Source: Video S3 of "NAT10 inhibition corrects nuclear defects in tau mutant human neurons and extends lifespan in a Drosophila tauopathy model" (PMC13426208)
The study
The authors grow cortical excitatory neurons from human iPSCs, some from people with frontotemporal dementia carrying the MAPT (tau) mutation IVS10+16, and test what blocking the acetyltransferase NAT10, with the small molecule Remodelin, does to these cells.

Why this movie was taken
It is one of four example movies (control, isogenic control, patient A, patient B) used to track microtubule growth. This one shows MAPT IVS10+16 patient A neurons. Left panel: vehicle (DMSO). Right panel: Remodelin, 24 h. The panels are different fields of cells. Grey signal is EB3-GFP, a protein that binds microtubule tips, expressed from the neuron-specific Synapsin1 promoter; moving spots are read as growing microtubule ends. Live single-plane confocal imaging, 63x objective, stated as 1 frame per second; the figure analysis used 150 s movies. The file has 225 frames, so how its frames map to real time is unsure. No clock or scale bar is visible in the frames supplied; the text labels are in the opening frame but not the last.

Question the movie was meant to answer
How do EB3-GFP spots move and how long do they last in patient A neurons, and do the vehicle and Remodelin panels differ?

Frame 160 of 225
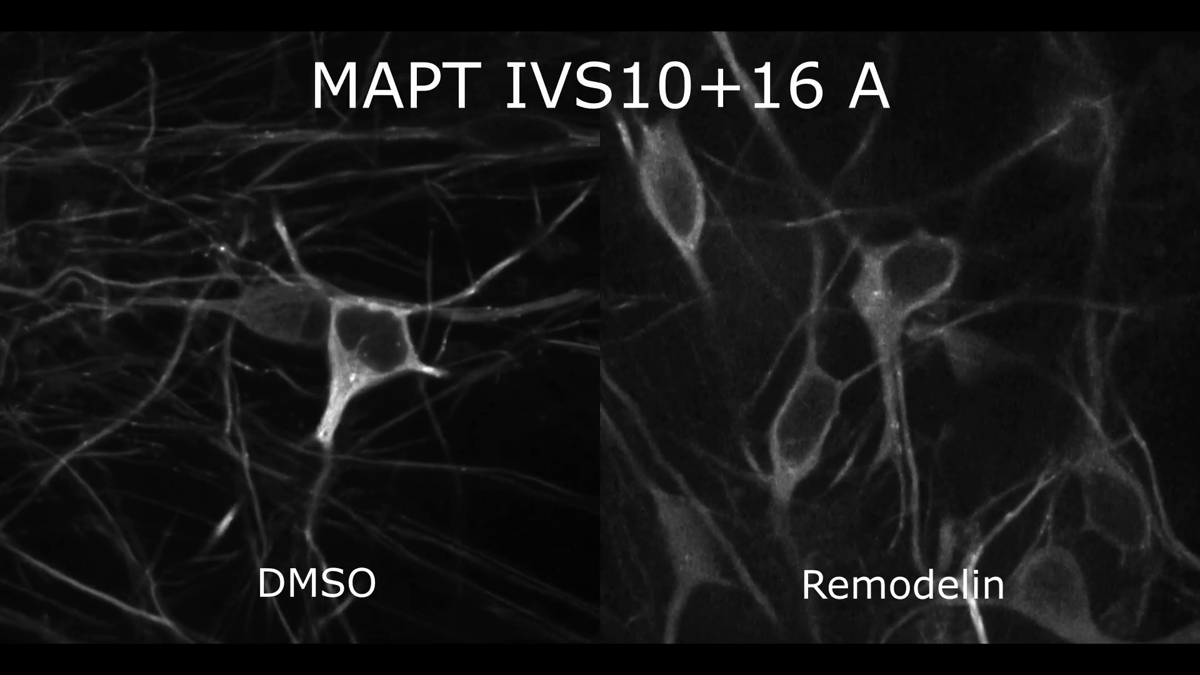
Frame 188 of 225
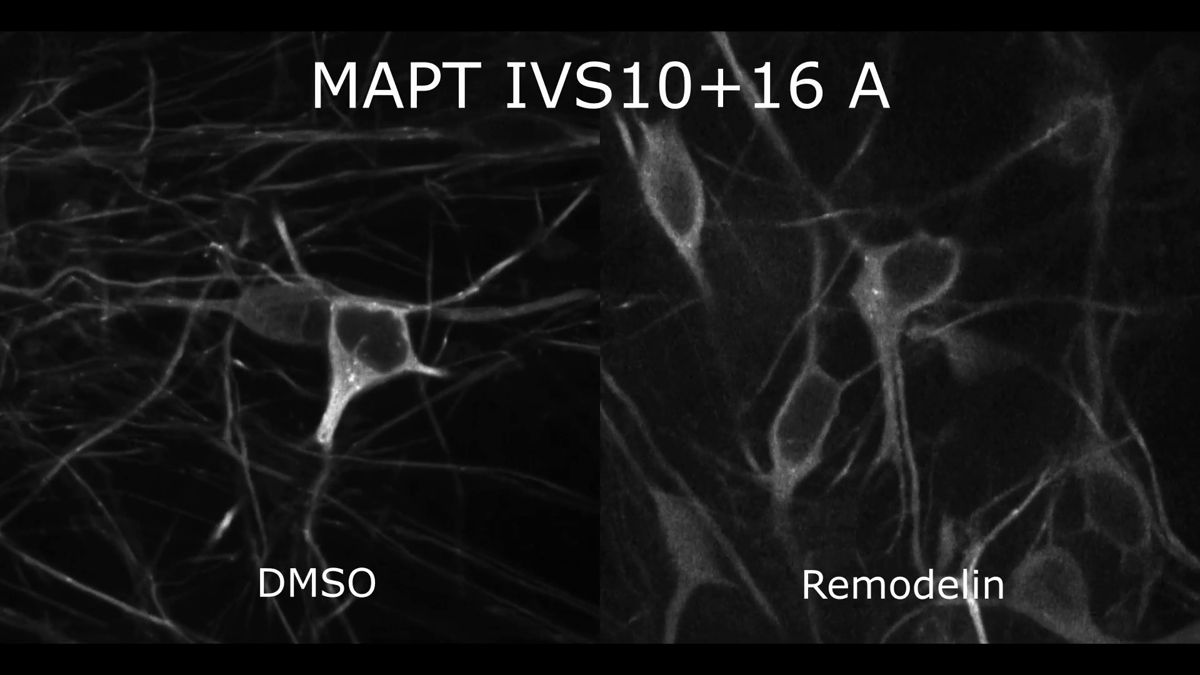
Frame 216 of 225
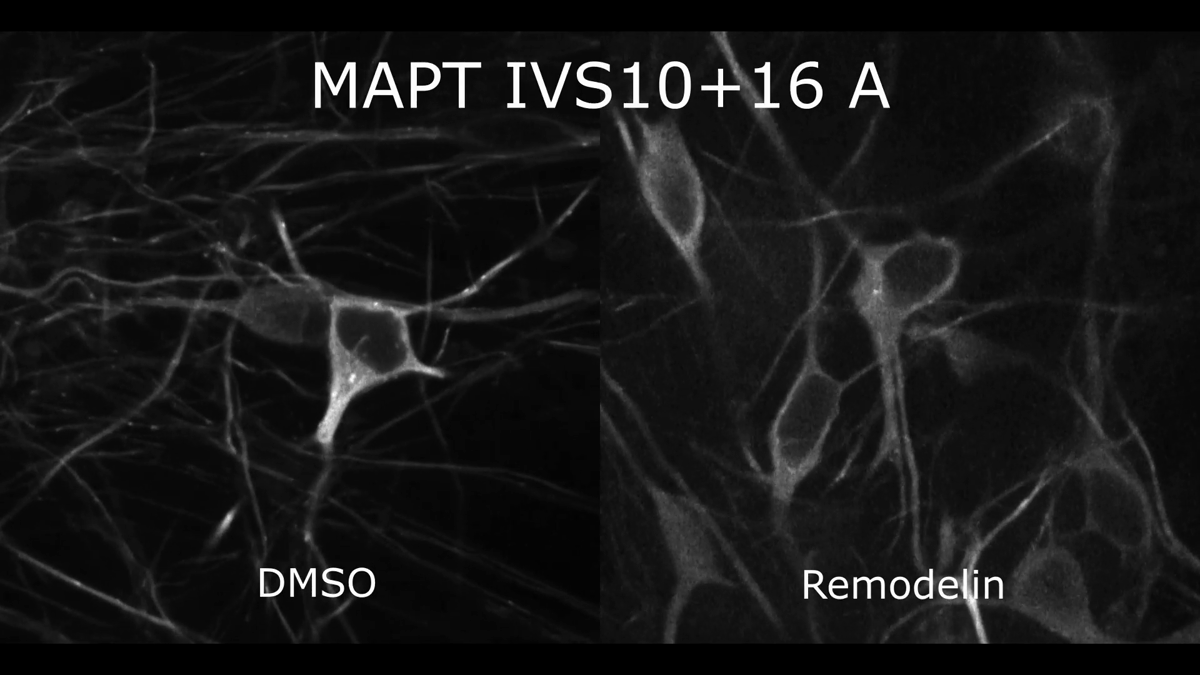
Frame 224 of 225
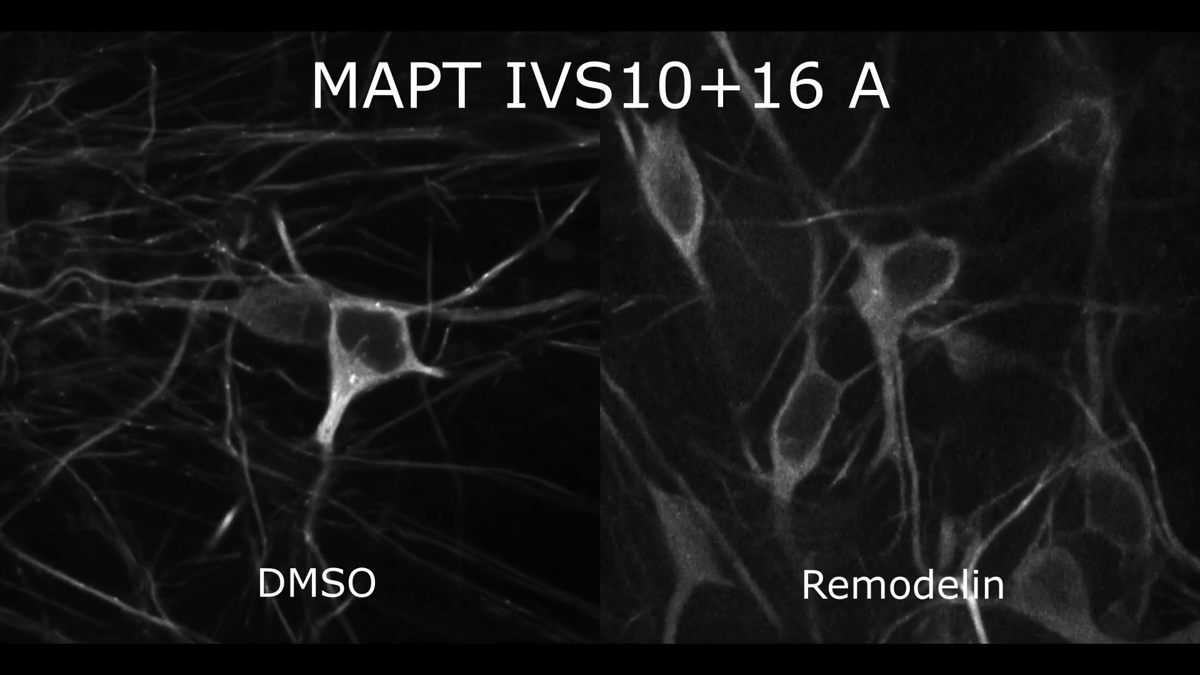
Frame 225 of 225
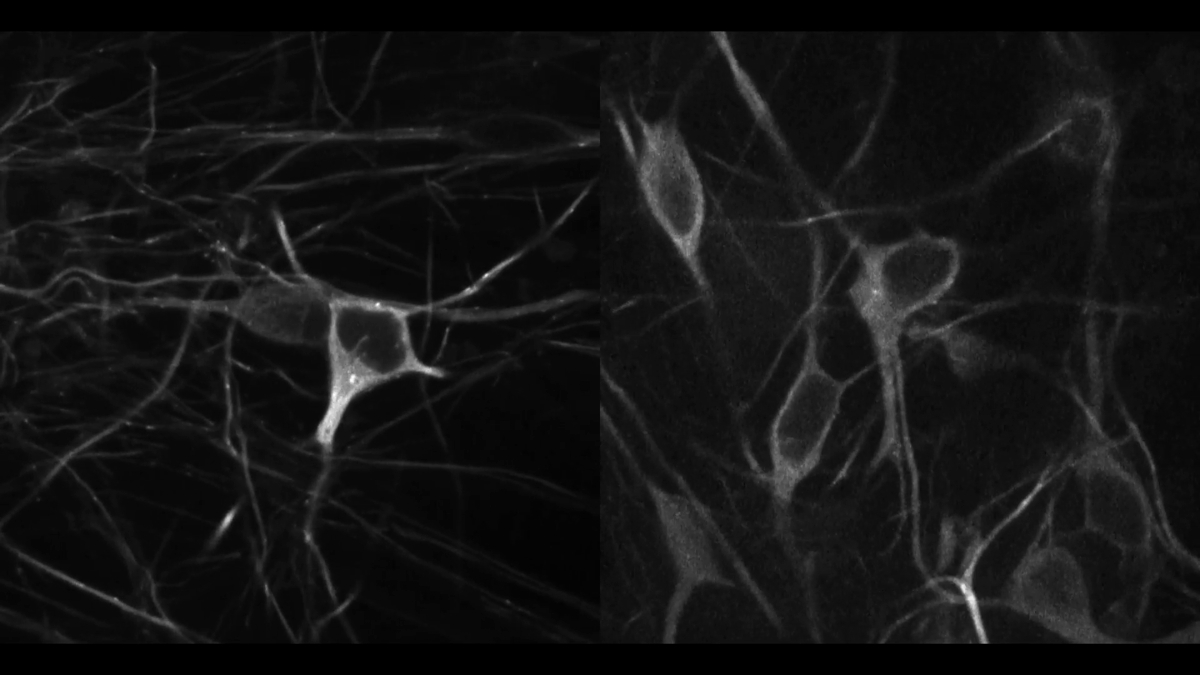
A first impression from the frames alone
Burst of small EB3 puncta between a fixed juxtanuclear pool and the base of a nuclear indentation. Seen: the compact spot keeps its place throughout. Late in the recording smaller puncta appear one by one, first at the base of the indentation and then nearer the pool, and are lost one by one while the indentation stays visible. Inference: microtubules may grow episodically from an organizing centre that faces the fold, so growing ends could load the nuclear envelope there. The first puncta appear at the fold base rather than at the pool, which would also fit nucleation at the envelope or Golgi, or ends arriving from elsewhere. A slight focus shift cannot be fully excluded.

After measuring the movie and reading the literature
EB3 spots near nuclear fold stay put
In one tau-mutant neuron three bright EB3 spots appear and fade near a nuclear fold, but they barely move and a similar set appears earlier in the movie, so they do not show microtubules growing from an organising centre into the fold.

The first reader saw small EB3 spots gather late in the movie between a bright juxtanuclear pool and the base of a nuclear fold, and proposed that an organising centre was sending growing microtubules at the fold. What the spots are cannot be tested here: there is no z-stack, no marker and no drug washout. Everything below concerns one cell.

The spots are real. At three sites local contrast rises several-fold in frames 172-190 and then declines. The file holds 150 distinct images, so the episode lasts about 24 s. A focus change has some support, since far-field contrast peaks at the same time, but the fold shaft and two intranuclear dots do not brighten.

The description needs correcting. An equally strong spot sat at the fold base at about frames 38-73, with others near the pool. Counting sites that brighten transiently gives 4-5 at frames 49-61 and 4 at frames 181-187, with few in between. One of the three late spots lies on the far side of the pool from the fold.

The interpretation fails on movement. None of the three late spots travels: shifts are 1-3 px. The tracker can see growth when it is there. In patient B vehicle, whose pool faces a nuclear concavity, an equal box gives 17-20 directed tracks (21-40%); here there are 1-4 (3-8%). Around the pool, moving tracks run 22 outward and 3 inward in patient B, but 4 and 3 here. Against my reading, the few directed tracks here lean outward at each threshold, other counts lean inward, and high background may hide comets, so rare growth is not excluded.

Stationary spots are also ordinary: they occur in 6 of 6 other somata, controls included. My best reading, inferred, is long-dwelling EB3-bright structures or paused ends coming in and out of view.

The source paper plots this same neuron in Figure 6A, with tracks at the fold base and in the fold, but reports only track duration; its supplements add no EB3 data. The attractive idea is already in print: the group's 2019 paper reports microtubules projecting into nuclei in 15 of 26 mutant and 2 of 19 control neurons, often from a focus resembling an organising centre. Patient B's movie illustrates that better than this event.

What remains is a weak lead: two dwelling episodes at one fold base. Low interest.

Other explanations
1. Episodic growth from the pool to the fold (first reader), about 8%. For: proximity; published foci resembling organising centres in these lines; radiating comets in 1 other cell (patient B); small outward lean of 1-4 tracks. Against: 0 of 3 late puncta travelled from pool to fold; 4 out / 3 in here.
2. Nucleation at the envelope or Golgi near the fold base, about 7%. For: 2 episodes some 6-9 px apart near the fold base. Against: no comet was seen leaving either; a dwelling spot is not a comet start.
3. Growth end-on along z, about 5%. For: would look stationary. Against: at ordinary speeds a tip should leave a confocal section in under 24 s (established knowledge and inference; section thickness not given).
4. Focus or local depth shift, about 8%. For: far-field fine contrast and fold contrast (about 36 to 42) peak at frames 175-188 and then fall, soma mean drops about 4%, and one box at an intranuclear dot jumps at about frame 173. Against: when rechecked by LoG the fold shaft is 17.0 / 16.9 / 17.9 and the two intranuclear dots do not rise (18.6 / 15.2 / 16.9 and 15.7 / 12.6 / 10.8); 23 of 30 tiles stay within about 5%. Local depth movement is not excluded.
5. Compression or display artefact, about 2%.

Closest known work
Nearest, opened: PMC6335264, same group, same IVS10+16 lines, same EB3 imaging. Plus ends projected into the nucleus in 15 of 26 FTD-MAPT versus 2 of 19 control neurons and 'frequently originated from a pronounced focus that resembled a microtubule organizing center', not detected in controls; nocodazole reduced folds. Same: pool, fold, proposed link. Left as new: only that 2 near-stationary episodes occurred at a fold base in 1 cell.
Opened: PMC7394546, EB1 comets repeatedly leaving somatic Golgi in fly neurons, with the warning that comet origin is not a perfect proxy for nucleation. Differs: moving comets, Golgi marker.
Abstract only: PMC7725499 and PMC5640514, nuclear-envelope organising centres in muscle; PMC4947180, centrosome loses organising activity in maturing neurons.
Source, opened: PMC13426208.

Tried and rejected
Duplicate frames and splice, drift, saturation, whole-field focus in 30 tiles, and a low-threshold spot count that showed no burst because background texture dominates. Ring measurements at an intranuclear dot gave negative values because they caught the nuclear rim; replaced by LoG in a check. Fold-to-pool kymographs showed vertical stripes; a left-soma-edge kymograph showed one clear moving object, and one track moved 14.9 px in 51 s along the lower margin, so some motion exists in this soma. One script stopped with an error and was rerun with matched boxes. Outward counts for distant neurites were not used: direction relative to this pool means little there. In patient B the outward excess persists with displaced centres (14-20 out, 3-7 in) but is strongest at the pool (22/3). Physical speeds are not given because pixel size is unknown.

